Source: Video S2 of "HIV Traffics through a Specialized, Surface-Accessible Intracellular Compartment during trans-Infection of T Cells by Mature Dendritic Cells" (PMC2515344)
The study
The authors use fluorescence microscopy to follow individual HIV particles in human dendritic cells (DCs), during virus uptake and during trans-infection, the passing of intact virus to CD4 T cells by DCs that are not themselves infected.

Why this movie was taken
It is the live-imaging test with primary DCs purified from blood, alongside similar films of monocyte-derived DCs. LPS-matured myeloid DCs were incubated with labeled HIV, plated on a glass coverslip dish and given Jurkat T cells. GFP-Vpr (green) marks the viral core; S15-RFP (red) marks the viral membrane, so a particle with an intact envelope should carry both (yellow where they overlap). The diffuse red cell is a Jurkat T cell labeled with CellTrace DDAO-SE; DCs carry no cell dye. Single panel: fluorescence, from whole-cell volume renderings, merged with the light image; part of the movie shows GFP/RFP only. Arrows are the authors' marks on particles. One image every 2 min; printed clock t = 0 to 38 (unit not printed, taken as minutes). No scale bar seen in the two frames checked.

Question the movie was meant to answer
Where is the labeled virus while a myeloid DC and a T cell are in contact, does it move between them, and do its two labels change?

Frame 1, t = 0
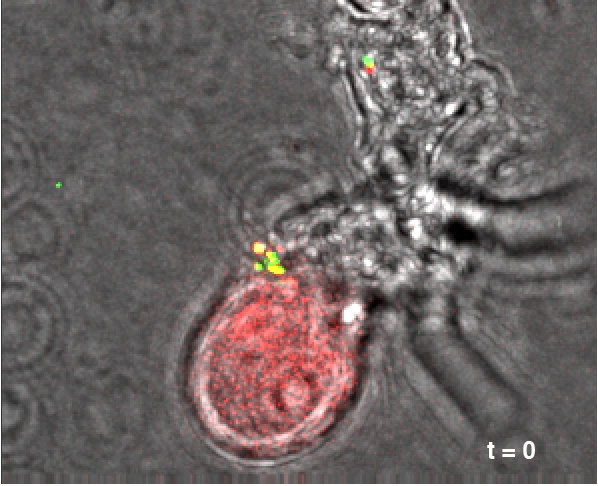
A mature myeloid DC, carrying HIV it captured earlier, is already touching a CD4 T cell, and much of the visible virus sits where they meet. In other work, mature DCs hold intact virions on their surface or in pockets, often still open to the outside [PMC3185725], and gather them at T cell contacts. This "infectious synapse" brings virus close to CD4 and coreceptor without the DC being infected. The labels test the virion's state: GFP-Vpr starts with the core, while S15-RFP stays in the envelope, so a particle that fuses should lose S15 first. Its Vpr should persist only for a while, since in other work Vpr also left fused cores within minutes to an hour [PMC4625717].

The dye-filled Jurkat cell narrows toward the granular, irregular DC, and a tight group of particles lies at the edge of this contact. Several carry both labels, consistent with enveloped virions; others are mostly Vpr, which could mean lost membrane or virions that never carried enough S15. Another spot over the DC material farther from the T cell shows Vpr and S15 side by side, perhaps neighbouring particles or one that moved between exposures. A lone Vpr-only spot lies off both cells, so lack of S15 alone does not prove fusion.

The clustering probably predates filming. Because depth is merged, I cannot yet say which cell holds these particles.

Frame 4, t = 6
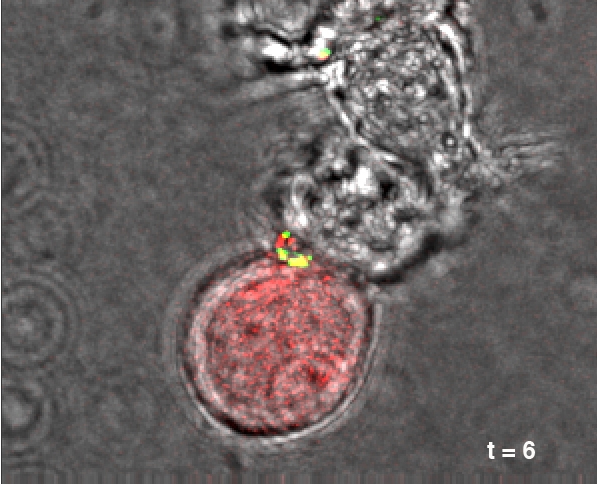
The virus stays at the DC-T cell junction while the DC around it remodels quickly, so the cluster is probably anchored there, by adhesion to one or both membranes or in a DC pocket. Broad veils that reached away from the T cell at t = 0 are withdrawn by t = 4. The DC material beside the T cell is then compact and rounded, with a border separating it from the granular body behind, so this may be two DCs. Such fast actin-driven ruffling is typical of mature DCs. The T cell loses its tapered end and rounds up but keeps contact.

The particles regroup into a short arc along the T cell margin. Most of the arc still carries Vpr and S15 together, giving no sign of wholesale fusion; S15-only patches could be shed membrane or dye in a T cell projection. No particle visibly enters the T cell.

The distant Vpr-S15 pair stays together while its offset changes direction, favouring one moving particle or a shared compartment. The lone Vpr spot vanished by t = 2, so it was weak evidence.

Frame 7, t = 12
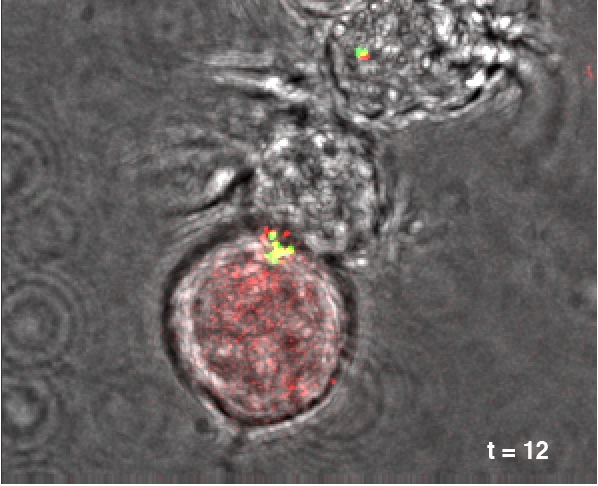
The virus stays fixed at the T cell contact while the DC behind it keeps reshaping, so its anchor is probably the junction itself: CD4 and coreceptor on the T cell, a small adherent DC patch, or both. The nearby DC body shifts to one side by t = 8, stretches out veils at t = 10 and is compact again on the other side by t = 12, yet the cluster barely leaves the same stretch of T cell margin.

By t = 12 the cluster has tightened and overlaps the T cell's rim rather than sitting just outside it. The T cell has itself shifted toward the DC, so this could be transfer to its surface, or T cell membrane spreading over or under DC-held virus. Vpr and S15 remain largely together, arguing against widespread fusion.

Two bodies separated by a clear border at t = 8 and 12 strengthen the two-DC reading. The distant Vpr-S15 pair travels with the farther one, so that virus is probably retained there.

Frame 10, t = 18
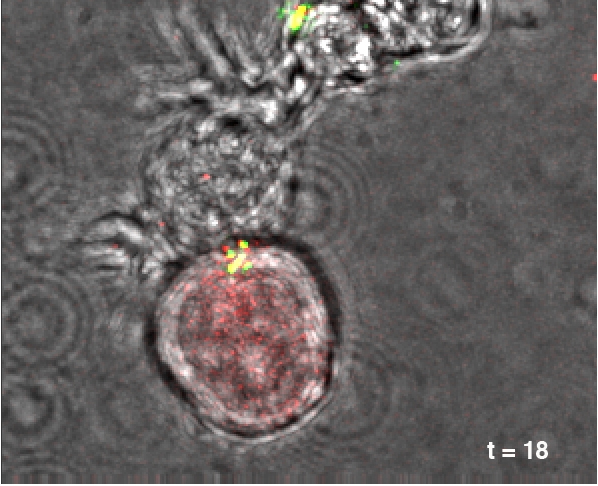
The DC and T cell hold their contact, and virus stays concentrated there as the near DC swings across the T cell's upper margin and spreads, with veils now reaching around the T cell's flank. Between t = 12 and 16 the cluster slides a short way along the T cell margin in the same direction, so "fixed" was too strong. It may still be tied to DC membrane or dragged by the moving contact, though T cell rotation could look similar.

The main group lies just inside the T cell's visible rim but gets no deeper. A small satellite carrying both labels shifts toward the DC by t = 16, then lies closer to the group at t = 18, suggesting local rearrangement rather than one-way transfer. Vpr and S15 still overlap, giving no sign of widespread fusion. S15-only specks on the DC may be shed membrane.

The farther DC's pair overlaps at t = 14, supporting a single particle. The larger dual-labelled cluster at its edge at t = 18 probably came into view as that DC moved.

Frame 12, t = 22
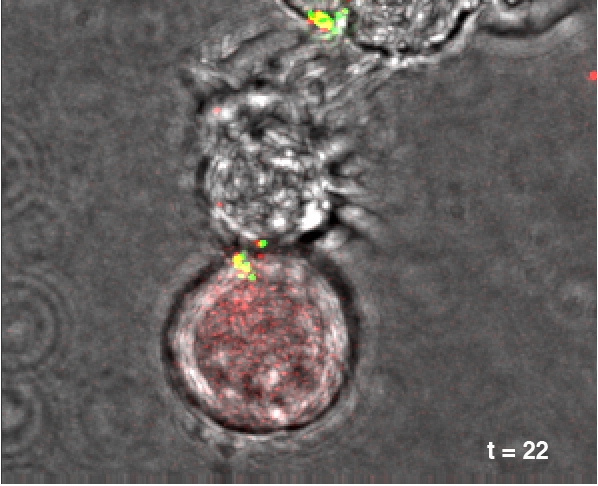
The near DC is pulling in and changing its polarity while its contact with the T cell persists: the veils along one T cell flank are withdrawn by t = 20, and by t = 22 the body is compact, shifted across the T cell, with projections on its opposite side. This probably reflects actin collapsing on one side and pushing out on the other. The T cell rounds up.

The main virus group does not follow that shift. It stays just inside the T cell's rim as the DC body slides past, which favours attachment to the T cell, though a thin DC membrane patch could still hold it. The satellite separates and lies in the cleft at the DC's edge, so it may be DC-bound. Its Vpr and S15 are side by side, but similar offsets in moving particles make fusion a weak reading; the main group remains dual-labelled.

The farther DC's larger cluster stays by its edge, reorienting among the veils between the two DCs, with no visible delivery toward the T cell.

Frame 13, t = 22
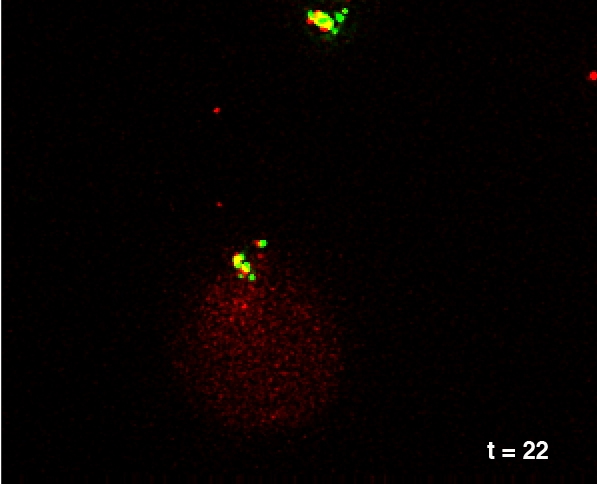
No time passes here: the clock still reads 22 and only the light image is gone, so nothing has moved, but the virus distribution is clearer. The near DC has essentially all its detectable cores at the T cell junction. Its body shows no other Vpr spot, only two faint S15-only specks that could be coreless membrane or vesicles. A brighter S15-only speck lies away from all visible cells, so such material need not come from the DC, and T cell dye debris would look the same. The concentration of cores fits the delivery site of an infectious synapse, although dim single virions could be missed.

The main group resolves into two bright dual-labelled bodies, probably several virions each, at the faint outer edge of the T cell's dye. That supports a peripheral position rather than deep entry. Small Vpr-rich spots sit on its T cell side, which could suggest envelope loss, but the farther DC's cluster has similar spots away from any visible T cell, so they are not evidence of fusion.

S15 lies on the same side of Vpr in the satellite and partly in the farther cluster, so some of that offset may be channel misalignment.

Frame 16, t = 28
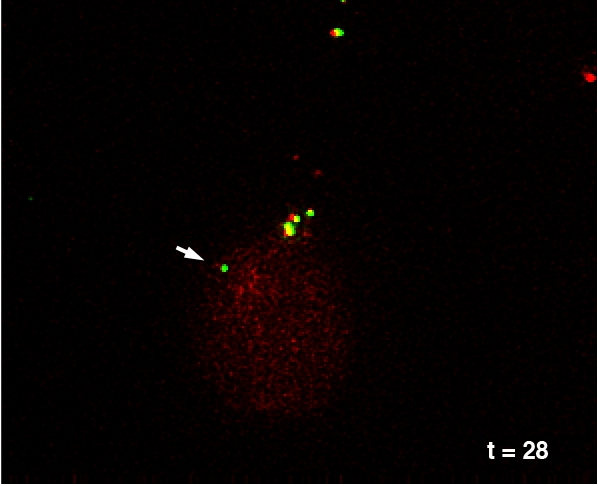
A virus particle parts from the synapse and moves along the T cell's margin, the clearest evidence so far for transfer. The arrowed particle borders the group at t = 24, is just separate at t = 26, and by t = 28 sits alone on the T cell's shoulder, about 30° farther round the cell. The T cell's dye-rich patch keeps its bearing, so the particle has probably slid along the surface rather than been carried by a turning cell. The group, satellite and S15-only specks over the near DC shift the other way, farther than the T cell itself, so DC pulling probably adds to the separation. That weakens my t = 22 reading: much of the group may still be DC-held. The T cell stretches toward the group by t = 28, a sign that the contact still grips.

The particle's Vpr stays equally bright. The trace of S15 under it at t = 24 is unreliable: that image has harsher contrast, the satellite's S15 looks stronger too, and grains of T cell dye are as bright. By t = 26 its S15 is at background, so it may have carried little all along. A Vpr-only spot far from the T cell again shows that fusion is not required. A peripheral position cannot distinguish surface binding from shallow entry.

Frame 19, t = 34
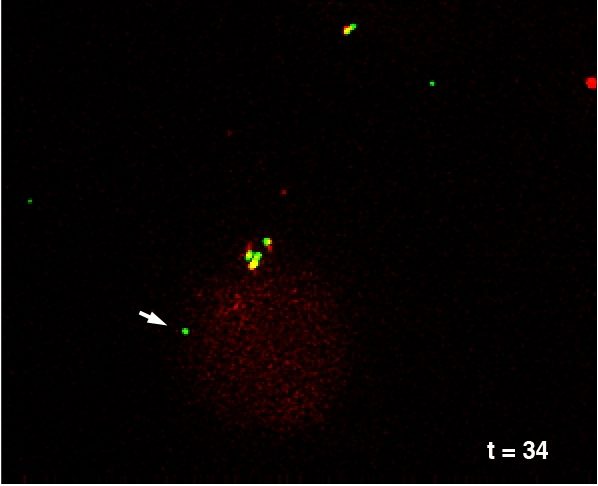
The freed Vpr-positive particle keeps travelling along the T cell's margin, which strengthens the case for transfer. It moves about 40° round the cell between t = 28 and 34, from the shoulder down the flank, without going deeper or floating off. Its gap from the DC-side group widens mainly by t = 30; after that both creep the same way round the cell, so later motion may be partly shared. The dye-rich patch inside the T cell swings only about 15° and returns, so whole-cell rolling explains little and surface drift is likelier. An unseen DC veil could still hold the particle. The T cell, drawn out toward the group at t = 28 and 30, rounds up again by t = 34.

The particle's S15 stays at background, like that of two nearly stationary Vpr-only spots far from the T cell, while the group stays dual-labelled, so bleaching is unlikely and fusion is not required. Its Vpr dips at t = 32 but recovers. Lasting Vpr weakly argues against early fusion, because fused cores elsewhere lost Vpr within minutes to an hour [PMC4625717].

Most virus stays clustered at the synapse, with its holder unresolved. A Vpr-rich spot protrudes toward the T cell at t = 30 but does not leave, so release looks rare and piecemeal.

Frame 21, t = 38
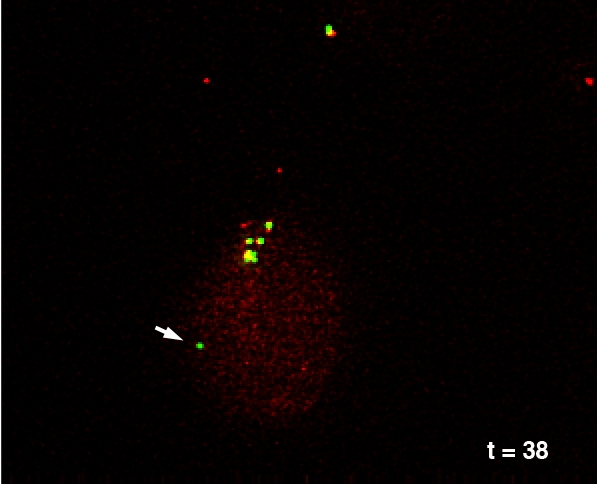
The T cell reaches back toward the DC, as it did at t = 28 and 30, while the virus group stretches along the contact, suggesting that the junction still has grip and is deforming. The rounded T cell lengthens again, its long axis about 1.3 times its short one by t = 38, and tapers toward the group. The tight group strings out toward the DC: a bright dual-labelled body, two smaller particles and the satellite. DC membrane pulled away from an adherent patch could do this, as could a T cell projection carrying virus; in other work T cells extend protrusions into DC virus pockets, and virus moved only into CD4 cells [PMC3185725].

The freed particle stays Vpr-only at the T cell's flank, about 25° farther round and now at or just inside the dye edge, consistent with transfer. Its Vpr has not faded. Merged depth cannot separate surface binding from shallow entry. The small group members, one of them nearly S15-free at t = 36, show S15 again at t = 38, so brief S15 loss is not fusion. The freed particle's absence is more persistent, though a weakly labelled virion remains possible.

The farther DC still shows a small dual-labelled spot; its large cluster of t = 18–22 is no longer in view. Overall, most virus stays synapse-associated, with one probable transfer and no proven fusion.

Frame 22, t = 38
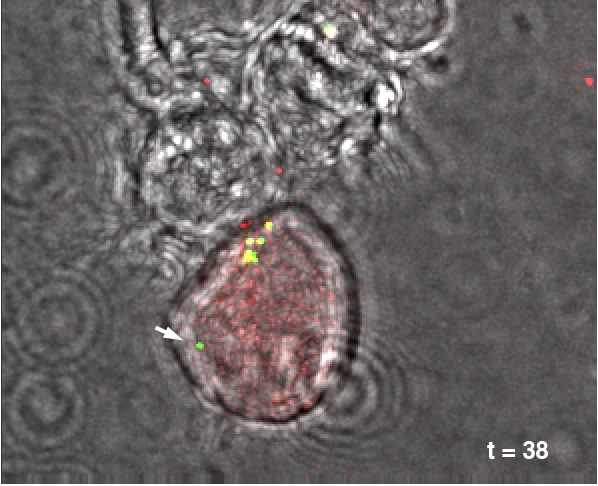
No time passes here; the clock still reads 38 and only the light image returns, so the cells and virus have not moved. What it adds is where the virus lies relative to the cell bodies. The T cell tapers to a blunt tip in the junction with the DCs, which supports the T cell itself reaching toward them. The whole strung-out group, including the satellite, lies inside the T cell's visible outline rather than over the near DC's granular body. That weakens my view that most of this virus is DC-held: T cell attachment is at least as likely, though a thin DC veil above or below could still hold it.

The freed Vpr-only particle also lies inside the outline, at a flank with no obvious DC overlap, strengthening the case for transfer. The dye stops short of the cell's rim, so its edge was a poor guide to the membrane, and surface binding and entry remain indistinguishable. The S15-only patch on the contact rim could be shed membrane.

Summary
Mature DCs can hold captured HIV without being infected and present it to CD4 T cells at a junction, the infectious synapse. At t = 0 the contact already exists, with most virus near it clustered there, so its assembly was not filmed. Through t = 22 the near DC throws out and withdraws veils and swings across the T cell, while the cluster slides only modestly along the T cell margin. Attachment at the junction probably holds it, through CD4 and coreceptor on the T cell, a DC membrane patch or both. From t = 24 to 28 one Vpr-positive particle separates from the cluster and travels along the T cell margin, about 95° round the cell between t = 26 and 38. The T cell stretches toward the cluster at t = 28–30, rounds by t = 34 and tapers again by t = 38, when the cluster is strung out within its visible outline, still largely dual-labelled. A farther DC carries virus whenever its virus-bearing part is in view and shows no visible delivery.

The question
The movie answers it partly. Location is clear in merged depth: most virus near the T cell stays at the contact (t = 0, 12, 22, 34, 38). Movement is probable for one particle, which separates at t = 24–28 and lies on the T cell's flank at t = 34 and inside its outline at t = 38, away from obvious DC overlap; a thin DC veil remains possible. No label change is shown for it. The S15 trace at t = 24 comes from an image with harsher contrast and is no stronger than grains of T cell dye; from t = 26 its S15 is at background, as on Vpr-only spots off the cells. It may never have carried much S15. Its Vpr does not fade over 14 min, weak evidence against early fusion because Vpr elsewhere left fused cores within minutes to an hour [PMC4625717]. Most clustered virus keeps both labels. Surface binding, entry and fusion cannot be separated.

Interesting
1. The cluster stays at the junction while the DC body moves, and ends within the T cell's outline. Much of it may already be T cell-attached, rather than DC-held; T cell protrusions reaching into DC virus pockets [PMC3185725] could do this. Confidence is moderate to low. Label both membranes, image in 3D, and block CD4 or Env; a brief protease or acid wash would test surface exposure.

2. The freed particle travels about 95° round the T cell margin in 12 min while the cell's dye-rich patch turns only about 20°. Rolling of the whole cell is therefore unlikely, and cortical flow carrying bound virus is a good candidate, though the surface could turn without the interior. In the authors' companion film with monocyte-derived DCs, a particle also leaves the synapse and reaches a distant T cell flank within minutes. Confidence is high for the displacement, low for the cause. Track surface beads and an actin reporter, with and without actin inhibitors.

3. S15-only specks recur over or near the DC (t = 22, 34, 38), and one sits almost still, away from all cells, from about t = 12. They could be coreless vesicles already in the virus stock, viral membrane left after DCs degrade or fuse with virions, or dye debris, which looks the same here. Confidence is high that they recur, low about origin. Use S15-labelled vesicles without virus, unlabelled T cells, Env-deficient virus, fusion or degradation inhibitors, and correlative electron microscopy.

